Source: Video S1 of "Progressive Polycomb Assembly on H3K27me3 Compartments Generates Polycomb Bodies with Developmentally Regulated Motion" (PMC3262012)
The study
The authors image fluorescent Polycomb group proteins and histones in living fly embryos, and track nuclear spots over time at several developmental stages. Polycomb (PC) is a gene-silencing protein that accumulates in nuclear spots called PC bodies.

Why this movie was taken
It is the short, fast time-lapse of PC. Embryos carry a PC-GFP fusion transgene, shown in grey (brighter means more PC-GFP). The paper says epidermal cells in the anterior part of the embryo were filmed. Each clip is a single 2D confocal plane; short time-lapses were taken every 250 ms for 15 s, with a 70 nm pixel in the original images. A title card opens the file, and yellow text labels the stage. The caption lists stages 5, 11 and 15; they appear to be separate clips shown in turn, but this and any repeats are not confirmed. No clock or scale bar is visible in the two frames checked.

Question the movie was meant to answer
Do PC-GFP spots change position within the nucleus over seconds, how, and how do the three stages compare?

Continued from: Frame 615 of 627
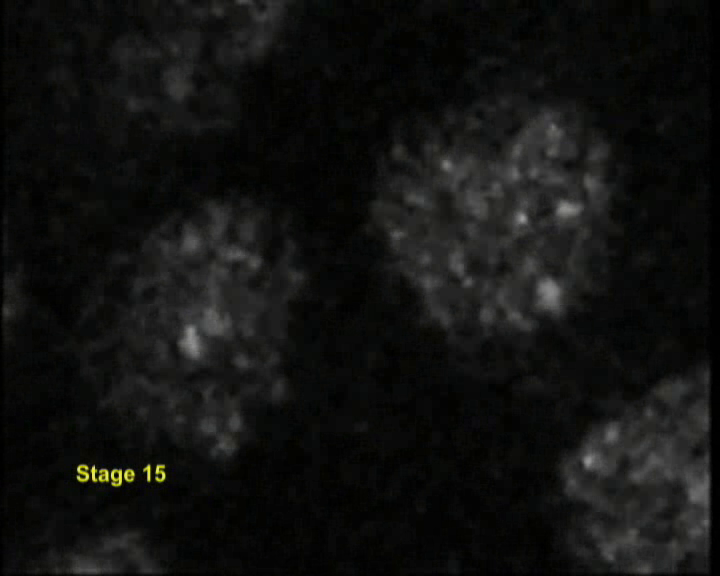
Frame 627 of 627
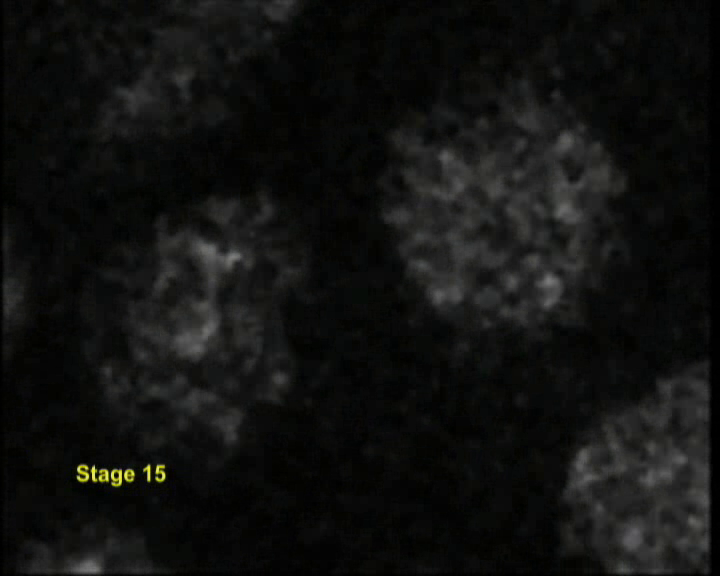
PC-bearing chromatin stays confined to the end of this stage 15 clip. In the rounded nucleus, the body near the margin, which had looked broad, contracts to a compact spot and recurs within a few percent of the nuclear width, looking dim and diffuse only in the last frame. The earlier broadening therefore reverses within moments, which argues against fusion and for noise, with chromatin tilting through the focal plane. A second marginal site and a more central one come and go near their own places, as separately tethered loci would.

In the neighbour, the bar's inner end fades, returns and ends blurred into an arc beside a dim region. PC chromatin may curve around a nucleolus there, but this is too brief and faint to establish a link.

Across the stages, PC goes from a few small sites, through a large body late in stage 5 and intense bodies at stage 11, to many closely held ones. Mobility does not follow the same simple line: the late stage 5 pair kept its arrangement about as well as most of these stage 15 bodies do, and the widest movement was at stage 11. Maturing chromatin may tighten the sites between stages 11 and 15, but with so few bodies, plus drift and bleaching, a steady growth in constraint is not shown.

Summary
Polycomb silences developmental genes as part of PRC1. From other work, its chromodomain binds H3K27me3, and target loci rich in PC form bodies above a diffuse pool. A body should therefore move as its tethered chromatin does.

The movie shows six clips of different cells, each nominally 15 s, so stage differences are comparisons, not filmed development. Early in stage 5 (frames 57–151), PC fills the nuclei; one small edge body reaches nearly twice the diffuse level, then fades and partly returns. Late in stage 5 (from 153), a large body stands out at about 2.5 times the diffuse level. At stage 11 (249–437), the strongest bodies reach about four times. Bodies there drift with their nuclei, jiggle locally and sometimes shift relative to one another. At stage 15 (439–627), many smaller sites share each nucleus and mostly stay near home.

Accumulating H3K27me3 and maturing chromatin probably explain the gathering of PC. Much of the flicker in single frames is noise, because many bodies stay in place when it is averaged out; slower fading probably reflects focus. Progressive dimming probably reflects bleaching. None of this shows PC release.

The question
Partly. PC bodies do change position within seconds, mainly by small, undirected jiggling in local territories, superimposed on nuclear drift and shape change. The larger late stage 5 body shifts by about a twentieth of the nuclear width (153–233) and keeps its spacing from its neighbour. At stage 11, the small body moves most: over about 6 s the line joining it to the big body turns by roughly 45 degrees while the nucleus turns only a few, and it sinks deeper as the big one keeps its depth below the margin (301–341). Two neighbouring stage 11 bodies instead keep their spacing and orientation (343–423), which fits the label of coordinated motion. With nuclear drift removed, stage 15 bodies mostly stay within a few percent of the nuclear width. Stage 15 thus looks tighter than the most mobile stage 11 bodies, but not clearly tighter than the late stage 5 pair. The early stage 5 body wanders by up to about a tenth, with low contrast. Few bodies and single planes make the stage trend suggestive, and no fusion is clear.

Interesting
1. PC gathers further within stage 5: the early body at its clearest (57–79) matches only the small late one, while the large late body (153) holds roughly three times as much PC-GFP relative to the diffuse pool. H3K27me3, which rises sharply in cycle 14 [PMC4358338], could create stable docking sites. Confidence is moderate: these are different nuclei, and the paper's 3 min movie also shows clear bodies early in stage 5. Following single nuclei through cycle 14, with and without PRC2 activity, would test it.

2. Two neighbouring stage 11 bodies repeatedly appear as one streak and then separate (409–437), and only one is distinct at the end. A flexible PC-coated segment could link them, possibly as parts of one domain or paired homologues. Confidence is low to moderate, because blur can bridge close spots. Fast volumetric imaging with tagged loci would show whether they move together.

3. The small stage 11 body is more mobile than the big one (249–341), along a path continuous enough to make mistaken identity unlikely. Larger assemblies may have more tethers or greater drag, or the big body may be held near the envelope. Confidence in the movement is moderate, in a size rule low, from one pair. Tracking many bodies in 3D, corrected for nuclear drift and rotation, would test whether size predicts mobility at each stage.

